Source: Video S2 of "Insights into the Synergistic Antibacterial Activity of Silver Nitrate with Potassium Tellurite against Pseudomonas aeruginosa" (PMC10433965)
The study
The authors test silver nitrate and potassium tellurite, alone and together, as antibacterials against Pseudomonas aeruginosa. They also expose the nematode Caenorhabditis elegans to the same agents to see how an animal host responds, with gentamicin, ciprofloxacin and buffer (PBS) groups for comparison.

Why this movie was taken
It shows the potassium tellurite group (label "Te"). Four to six synchronized L2 larvae were put on agar plates containing 10 times the bacterial MIC (2.5 mM tellurite), with E. coli as food, and followed for 5 days. Live worms, motility (head swings, body bends), body length and width, and offspring were scored. The view is a round microscope field with no fluorescent marker described. Printed labels give the day: "Te Day1" in the first frame, "Day 4" in the last, so the file appears to join clips from different days. Magnification, scale and frame interval are not given. Fields and magnification may differ between clips.

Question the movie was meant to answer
What do the worms on tellurite look like, and how do their number, size, movement and any offspring compare from day to day?

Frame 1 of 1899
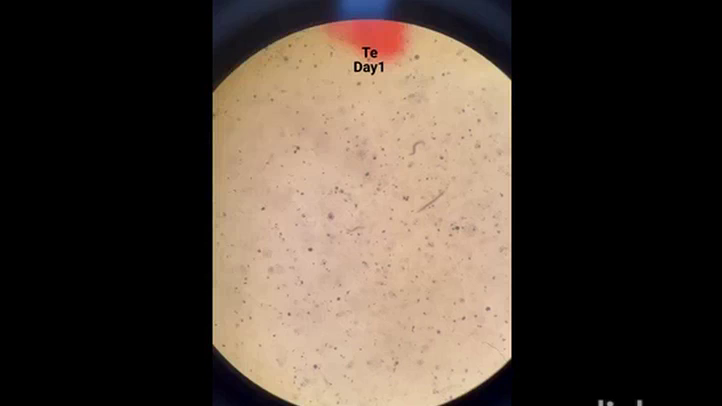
Young *C. elegans* larvae are being kept on agar with *E. coli* as food and 2.5 mM tellurite, which they can meet through both the gut and the cuticle. A larva feeds by pumping bacteria through its pharynx into the intestine, and it crawls as excitatory and inhibitory motor neurons contract body-wall muscle on one side while relaxing the other. Well-fed L2s normally molt through L3 and L4 and become egg-laying adults within about two to three days, so body size, bending and offspring together report on feeding, neuromuscular function and development. In *E. coli*, tellurite lowers reduced glutathione and generates reactive oxygen species (PMC3184162); the experiment asks whether a worm withstands a dose ten times the bacterial MIC.

On day 1, at least one slender worm is recognizable, held in an S-shaped bend typical of crawling, with a fainter, shorter probable larva nearby. A longer, nearly straight object could be a third animal that is paused, slack or dead, or simply a fiber; posture alone cannot decide. The bend suggests working muscle, but one frame cannot show movement. The unequal lengths of the two likely larvae may reflect uneven growth or partial focus. The dark specks could be debris, bacterial clumps or reduced tellurium; nothing here distinguishes these.

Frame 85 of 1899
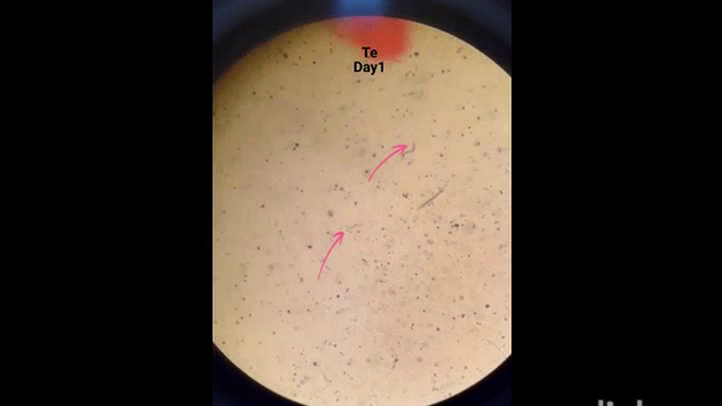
At least one larva still has a working motor circuit on day 1. The curved worm slides along its own body axis relative to the fixed specks: its hooked end straightens and withdraws as the opposite end extends, and most of this happens in the second half of the interval. This fits a bending wave passing along the body, with motor neurons contracting muscle on alternate sides so the worm pushes against the agar. Head and tail cannot be told apart, so this could be forward crawling or a reversal. Without a frame interval, its speed cannot be compared with that of an untreated worm.

The smaller larva, which the authors also mark with an arrow, shows no clear displacement and fades as the lighting and focus change. The long straight object stays rigid and is left unmarked, so it may be a paused or dead animal, or a fiber. Tellurite has therefore not paralyzed every larva, but one moving worm says nothing about growth or later survival.

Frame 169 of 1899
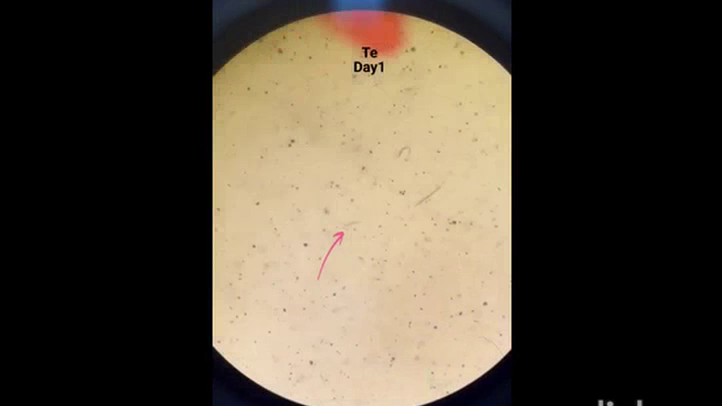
The curved larva keeps bending and creeping along its own body axis, so its motor circuit is still active. Its shallow S changes through a tighter curve into a deep arch, with both ends now pointing the same way, while the body moves only a fraction of its length past the surrounding specks. To hold such an arch, body-wall muscle must shorten along one side while the opposite side relaxes. This could be a large bend during slow crawling, or the start of a reorientation. Deep bending with little progress might also mean poor coordination or grip, but a healthy larva dwelling on food moves this way too, so it is not evidence of tellurite toxicity by itself.

The smaller marked larva shows no clear bend or displacement beyond the shift of the whole field. The long straight object again moves only with the specks, which strengthens the case for a fiber or an inactive animal. Neither can be called dead from stillness this brief.

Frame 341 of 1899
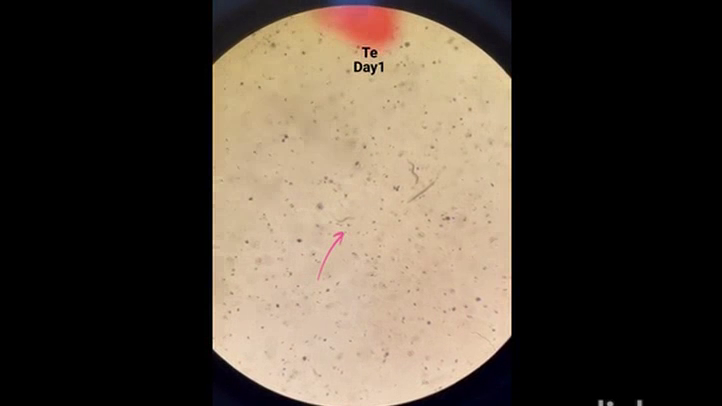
The curved larva now turns bending into travel. It leaves the deep arch by the leg nearer the straight object, draws the other leg over the bend behind it, and settles into a shallow S, advancing roughly one body length past the specks. The arch therefore looks like a reorientation, and this progress weakens the poor-coordination or poor-grip reading in my last note. In untreated worms, motor neurons sense the curvature of the segment ahead and pass the bend along, while GABA neurons relax the opposite muscle. That circuit probably still works here on day 1, though head and tail remain indistinct.

The smaller larva stays in place but now shows a gentle curve. It may be flexing slightly, but sharper focus could reveal the same posture, so its activity remains unresolved. The straight object still neither bends nor moves relative to the specks, so it contributes no evidence of motility.

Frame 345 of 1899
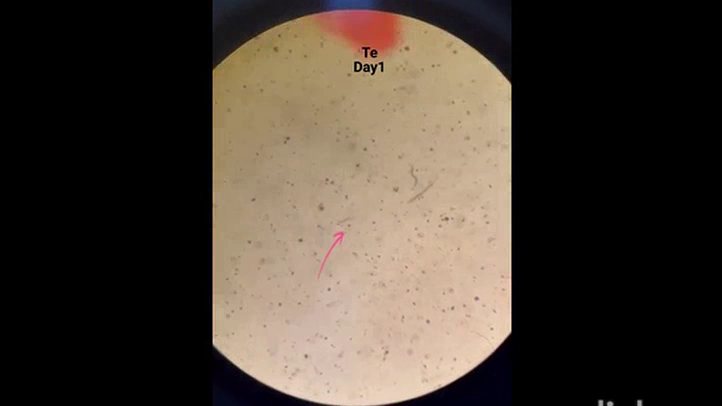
The larvae did not visibly change their behavior over these four frames. The crawling larva keeps its shallow S beside the straight object, with no clear advance past the surrounding specks. A bending wave needs repeated muscle contraction and relaxation to carry the body forward, so so brief a hold cannot be distinguished from a pause or from one instant of slow crawling. It does not indicate that tellurite is weakening the motor circuit.

The smaller larva looks fainter and straighter than a moment ago, but the whole field dims, refocuses and changes scale slightly at the same time, so this is not reliable evidence of muscle relaxation. It also weakens the possible flexing I raised in my last note, since its apparent curve varies with focus. The larva has stayed in place among the same specks, and whether it is resting, impaired or dead remains open.

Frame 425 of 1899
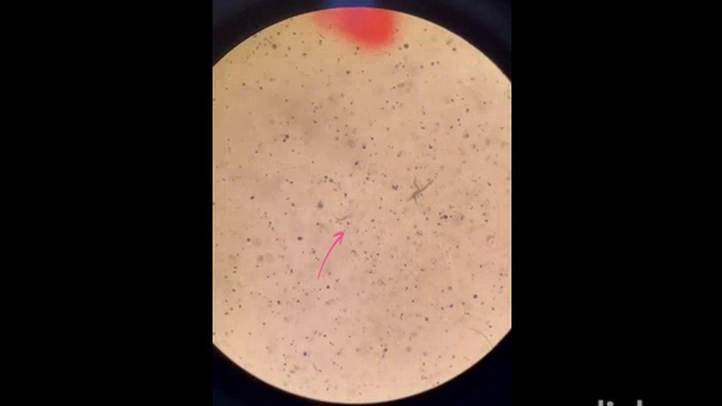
The crawling larva resumes travel after the brief hold, so that hold was probably a pause or one instant of slow crawling rather than failing muscle. Its lower end reaches the straight object and passes onto it, carrying the body forward by roughly half its length past the specks, with the clearest advance late in the interval. The same end has led since the larva left the deep arch, which suggests sustained travel in one direction, as expected if motor neurons are still passing bends along the body.

The straight object shows no visible recoil or bend where the larva overlaps it. Healthy worms usually move away from gentle touch through their touch receptor neurons, so this modestly favors a fiber or an unresponsive animal, although the larva may lie above or below it without pressing on it. The smaller larva looks curved again as focus sharpens but stays in place, leaving its activity unresolved.

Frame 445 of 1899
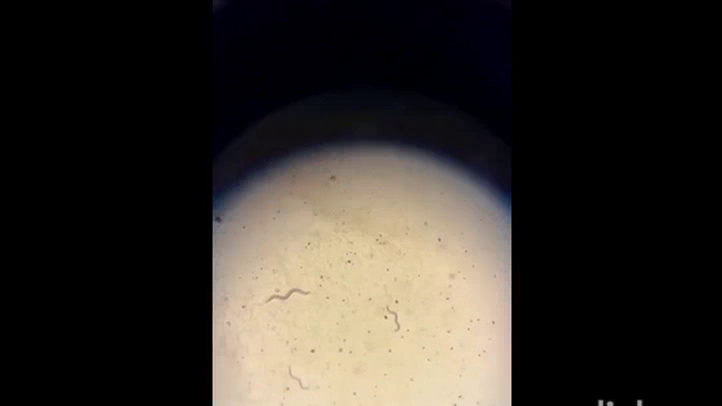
The movie cuts here to another clip, so the three worms now in view cannot be matched to the day 1 larvae, and their apparent growth cannot be measured without a scale. No day label is visible yet. All three worms hold alternating bends. In crawling worms, motor neurons produce such bends by contracting muscle on one side and relaxing the other, so the posture fits preserved muscle tone, though a dead worm can also stay curved.

The largest, darkest worm is clearly longer and thicker than the other two. This could reflect uneven feeding or molting under tellurite, different starting ages, or a mother with offspring; the frames cannot separate these. None clearly travels past the specks. The middle and faintest worms may shift slightly at their lower ends, but the shading is changing too. So brief a view does not indicate paralysis. The paler, textured ground around them is probably the *E. coli* lawn, where fed worms often dwell.

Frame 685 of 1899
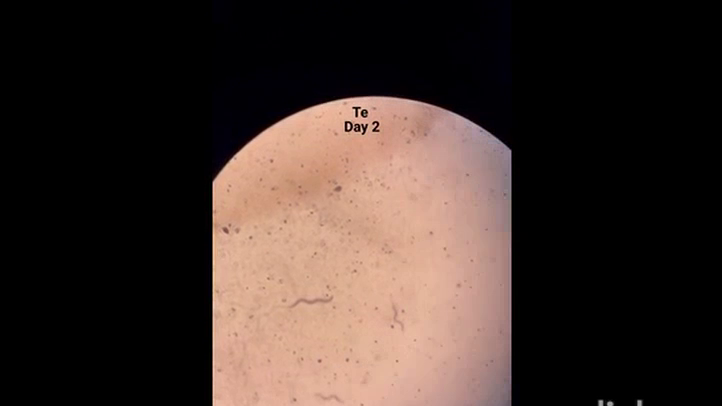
All three worms are alive and crawling, and the label that has now appeared dates this to day 2. The largest advances roughly a third of its length past the nearby speck, lengthening the faint line behind it, which is probably its track in the lawn. The middle worm slides by about a quarter to a third of its length between the two specks beside it, moving up a faint line that already lay beyond its upper end. If that line is its own older track, the worm is reversing. The faintest moves nearly one body length while turning, its rear following into the space its front held. So the stillness in my last note only reflected a brief view.

Motor neurons are probably still passing alternating muscle contractions along each body, so tellurite has not abolished locomotion in these animals, though mild slowing cannot be excluded without a control or timing.

The smaller two remain about two-thirds the length of the largest. L2s normally need about two days to reach egg-laying, so offspring this big are unlikely by day 2; uneven growth or starting age fits better. The overall tint shift follows the lighting, so it is not evidence of tellurite reduction.

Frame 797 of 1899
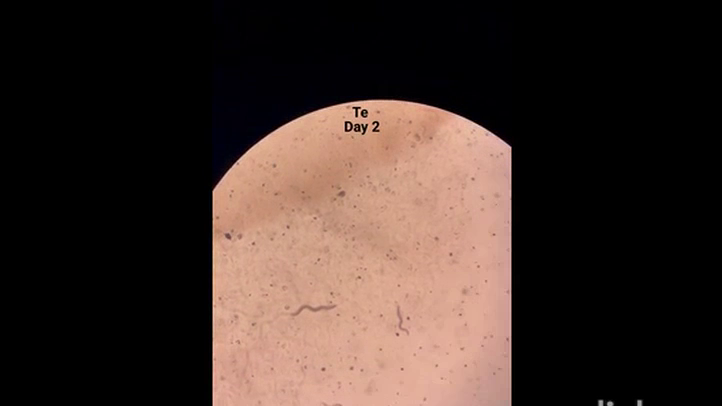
The worms slow from travel to small posture changes and slow creeping. The largest worm's front end starts hooked upward and then lies flatter, while its body keeps its place beside the neighbouring specks. The middle worm keeps sliding along the faint line at its upper end, but only by about a seventh of its length, with its lower end drawing into a hook between the same two specks. This continues its probable slow reversal along an older track. The faintest worm largely leaves the view because the field drifts, so its exit is not evidence of crawling.

In untreated worms on food, serotonin signalling favours dwelling, while the neuropeptide PDF favours roaming (PMC10752585). A dwelling bout is therefore a plausible reading here, but fatigue or mild tellurite toxicity could look the same. The earlier crawling argues against paralysis, and the retained bends fit preserved muscle tone. The winding marks behind the largest worm and across the lawn are probably older crawling tracks, now in clearer focus. No eggs or hatchlings can be recognized.

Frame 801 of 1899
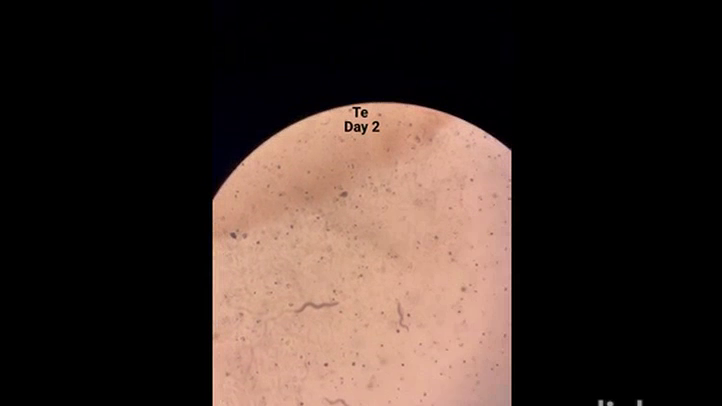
The worms did not visibly change their behavior over these four frames. The largest worm keeps the same shallow bends and its place beside the neighbouring specks, and the middle worm still lies between its two specks with its lower end hooked. Both shift only as the whole field shifts and shrinks slightly, so this is no evidence of crawling. The hold continues the stay-in-place phase from my last note, but it is too brief to separate dwelling on food from fatigue or a toxic effect of tellurite.

More of a curved worm comes back into view at the lower edge, probably the faintest one. The reframing uncovers it, which supports my reading that it had not crawled away. Its alternating bends fit preserved body-wall muscle tone, so all three day 2 animals are probably still present, with no recognizable offspring.

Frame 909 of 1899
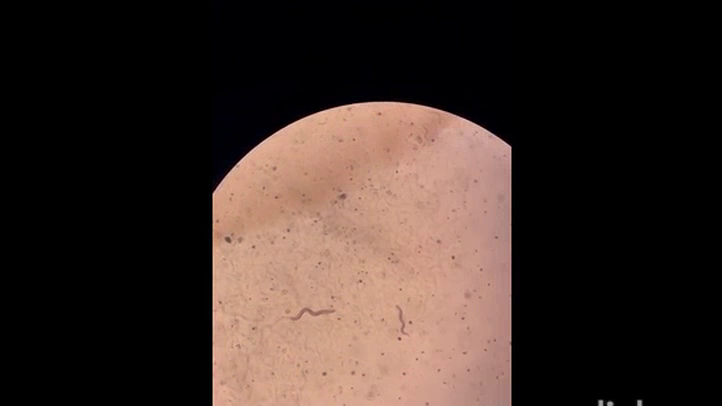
The two worms in view are now nearly still, but both go on making slow, small adjustments. The largest deepens the bend in its front of its rear track, lowers its front end and slips back by about a twentieth of its length. The middle worm creeps less than a tenth of its length farther along the faint line, curls its upper end over and folds its lower end flatter beside the same speck. These changes are measured against sharp, fixed specks, so refocusing does not explain them.

Dwelling worms usually keep making small movements of this kind, so dwelling fits better than full quiescence. Larvae do enter a sleep-like state before each molt, and in other work cellular stress can induce sleep through the ALA neuron, but both states suppress body movement. The frames cannot show molting, pharyngeal pumping or a response to touch, so a drowsy state or toxic slowing remains possible. The faintest worm leaves view again as the field shifts, so its absence is not evidence of loss.

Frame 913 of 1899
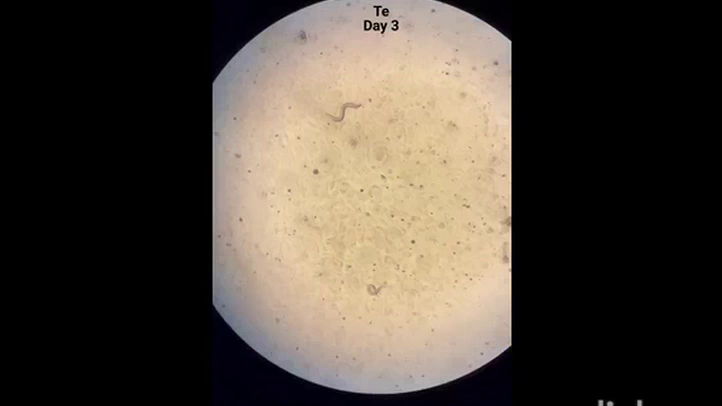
The movie cuts to day 3, where at least two worms still hold actively shaped postures. They cannot be matched to the day 2 animals, and their sizes cannot be compared without a scale. The upper worm carries deep alternating bends, as when motor neurons contract muscle on one side and relax the other. The lower worm is wound into a tight loop with one end projecting. Such a loop could be an omega turn, in which a healthy worm strongly contracts one side to reorient, but poor coordination or death in a curled position could look the same until it moves.

The lawn is covered with curved, looping marks, probably crawling tracks, though texture in the bacteria or agar could contribute. Untreated L2s would normally be adults laying eggs by about now. No eggs or hatchlings can be recognized here, but they may be too small to resolve or lie elsewhere, so this does not show that tellurite delayed reproduction.

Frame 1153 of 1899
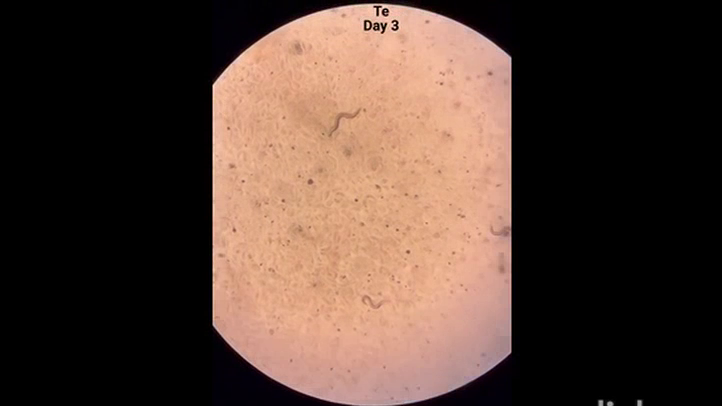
The day 3 worms are alive and can release strong bends, so tellurite has not locked their muscles. The lower worm keeps its loop for roughly the first two-fifths of the interval, swinging only its free end, then opens it into a hooked S and holds roughly that shape, shifting only slightly past the specks. Uncoiling requires the shortened side to relax while muscle elsewhere contracts, which rules out death in a curled position. It may be the end of an omega turn, though the slow release and little travel afterwards could also reflect poor coordination.

The upper worm mostly holds its bends at first, then flattens them late as its lower end swings outward; it barely advances. A third curved worm becomes clearer at the edge, partly because the field shifts, and may also be extending.

The short curved marks across the lawn show no clear independent movement, which favors tracks or surface texture over hatchlings.

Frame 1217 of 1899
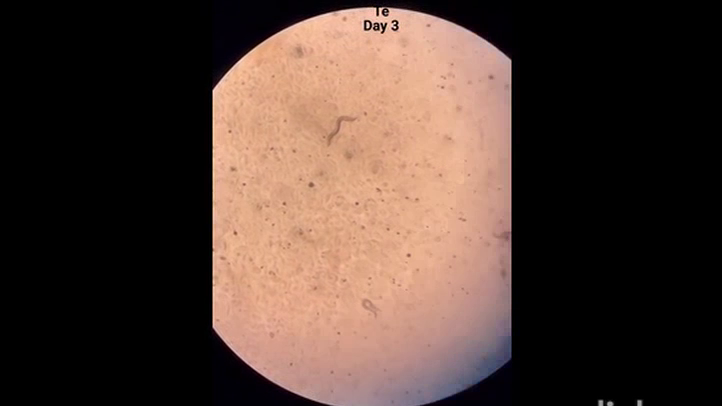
The lower worm winds itself back up: its hooked end gradually folds toward its body, then a quicker late movement brings it into a tight loop with the other end swung outward. Muscle along the inside of the hook is probably contracting again while the opposite side relaxes. Because the worm recoils almost where it uncoiled, my earlier omega-turn reading is weaker, since that turn normally ends in travel on a new heading. Repeated coiling could reflect poorly balanced excitatory and inhibitory drive, perhaps from tellurite, but foraging or local reorientation could look similar.

The upper worm slides gradually along its own axis through the whole interval, lower end leading, by about an eighth of its length past the specks at its ends. Its steady creep does not share the lower worm's abrupt late coil, so the two are probably moving independently rather than responding to one disturbance. The worm at the edge is too dim at the end to judge. Muscles still work on day 3, but sustained travel is absent here.

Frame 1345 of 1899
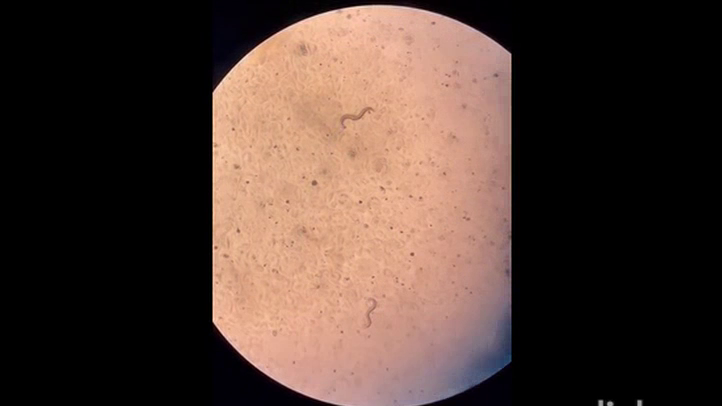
Both recognizable day 3 worms now crawl. The lower worm first tightens its loop until its ends cross or nearly touch. It then threads its lower end out into a shallow S while the remaining bend stays by the same specks. Strong one-sided contraction followed by an orderly release revives the omega-turn reading and weakens the case for uncoordinated coiling, though its onward travel is still short.

The upper worm holds its bends at first, then slides roughly a third of its length past the specks with its upper end leading, opposite to its last slide. In untreated worms, command interneurons switch between forward and backward crawling (AVB and AVA, respectively), so that switch probably still works here. The edge worm slips out of view by more than the field shifts, so it probably crawled away. Mild slowing by tellurite remains possible.

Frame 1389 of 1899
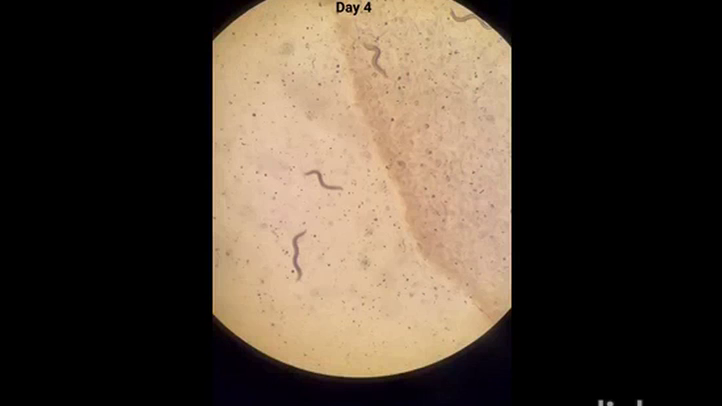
On day 3 the lower worm finishes opening its loop: its trailing bend flattens as the lower end reaches outward, then it largely holds a shallow S. The upper worm curls its lower end into a tighter hook and keeps it there. Local muscle control therefore persists, but travel has paused again.

The movie then cuts to day 4, where at least four worms are in view, all with alternating bends that fit preserved muscle tone. Two lie on clearer ground, probably bare agar, beyond the thick rim of what is probably the *E. coli* lawn; the others are on the lawn side. Worms normally stay on good food, and in other work they leave lawns that are harmful or depleted, but exploration could also bring them here. Their similar lengths suggest older animals rather than fresh hatchlings. They look stouter than the lower day 3 worm and about as stout as the upper one, but without a scale this does not establish growth. A few tiny curved marks near the rim could be hatchlings or debris; only movement would distinguish them.

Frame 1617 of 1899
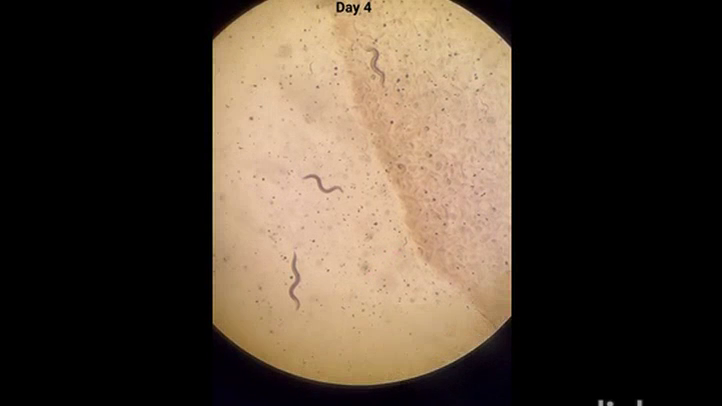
Tiny larvae are crawling beside the large worms on day 4, so these worms have probably reproduced on tellurite. The authors' arrows mark two curved bodies about a quarter of the large worms' length. The one at the lawn rim bends and advances along the rim by about two-thirds of its own length past fixed specks. The one outside the lawn slides a short way and back while its main bend passes from one end toward the other. A third, unmarked one within the lawn bends into an arch and then creeps forward by about half its length. Debris would not do this. Early in the clip four large and three tiny worms share the field, more than the four to six larvae put on each plate, so at least one was probably born there; stunted founders could not explain them all.

The large worms also move. The lowest travels steadily, obliquely away from the lawn, by a quarter to a third of its length, until the speck by its leading end lies at its midbody. The middle worm backs up by about an eighth of its length and returns, while its lawn-facing end swings one way, then the other. Such swings are typical of a foraging head. The worm on the lawn slides only slightly, and the one at the edge crawls out of view early. Motor circuits therefore work in both large and tiny worms.

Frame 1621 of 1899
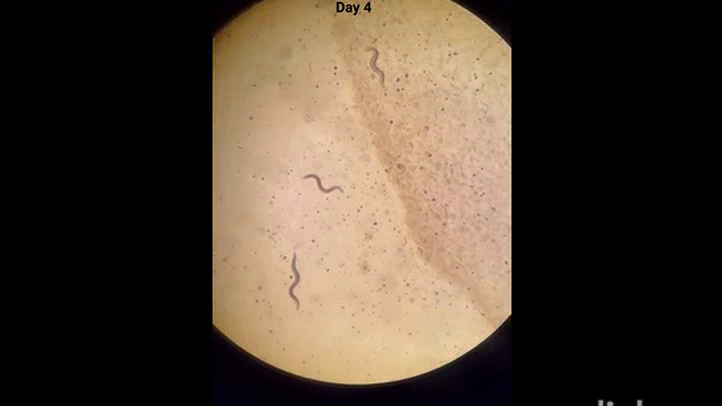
The day 4 worms did not visibly change their behavior over these four frames. The lowest worm keeps the same bends with the same speck at its midbody, the middle worm's lawn-facing end holds its position between swings, and the worm on the lawn stays beside its neighbouring specks. Because sustained crawling and head swings came just before, so brief a hold is probably one instant of ongoing movement or a short pause, and says nothing about weakening by tellurite.

The three tiny larvae, at the rim, just outside it and within the lawn, also keep their shapes and places. They were bending and creeping moments earlier, so this short hold does not weaken the reading that they are live hatchlings. The shift in shading across the agar follows the lighting, so it is not evidence of tellurite reduction.

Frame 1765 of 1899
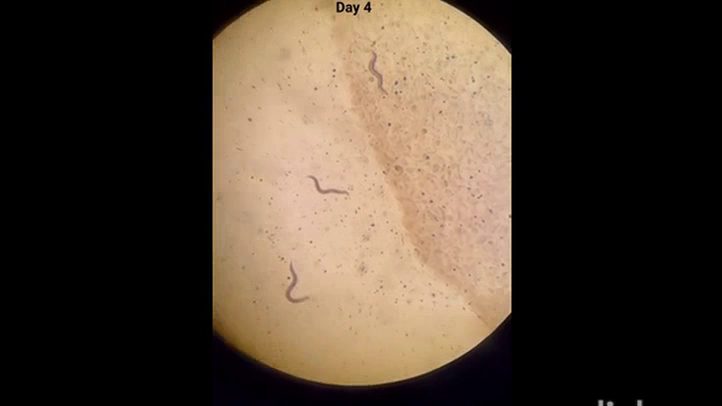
The lowest worm changes heading: the end that led it away from the lawn swings sideways toward the lawn during the first half of the interval, then largely holds a J-shaped bend while the rest of the body creeps slowly after it. Muscle on the inside of that bend probably shortens while the opposite side relaxes, so the worm can still steer on day 4. The middle worm creeps toward the lawn by about a sixth of its length, lawn-facing end first, which supports my reading of that end as the head. The worm on the lawn slides forward by a similar amount.

In untreated worms, olfactory neurons such as AWA and AWC help steer animals toward bacterial odors. These turns could be food-seeking, which modestly weakens the idea that the worms were avoiding the lawn, though chance reorientation fits too.

The tiny larvae keep moving. The one within the lawn crawls about two-thirds of its own length deeper into it, the one at the rim straightens and creeps another quarter length along the edge, and the one outside bends from a shallow arc into a tight hook. Coordinated bending in animals this small means hatchlings on this plate are alive and mobile, although their growth cannot be judged.

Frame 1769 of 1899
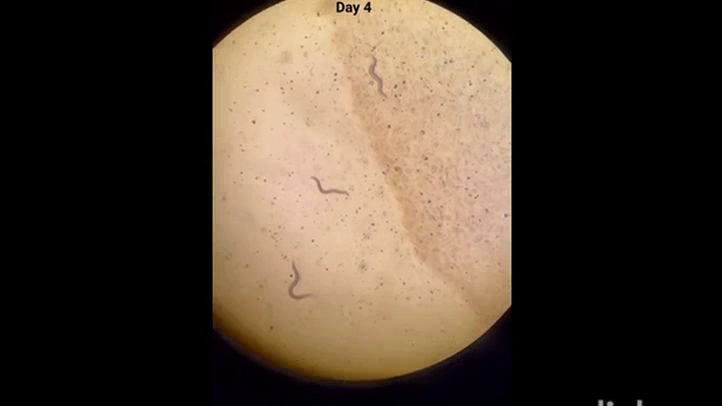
The day 4 worms did not visibly change their behavior over these four frames. The lowest worm holds its J-shaped bend beside the same speck, with its leading end still turned toward the lawn, so muscle on the inside of that bend is probably staying shortened. The middle worm keeps its bends and the worm on the lawn stays beside its neighbouring specks; all three shift only as the whole field shifts and shrinks slightly. Because slow creeping and steering came just before, this is probably one instant of the same search or a brief pause, and it neither supports the food-seeking reading nor indicates weakening by tellurite.

The tiny larvae are still faintly present in the same places relative to nearby specks. Their fading therefore reflects focus, not departure, and so brief a hold says nothing against the crawling they showed just before.

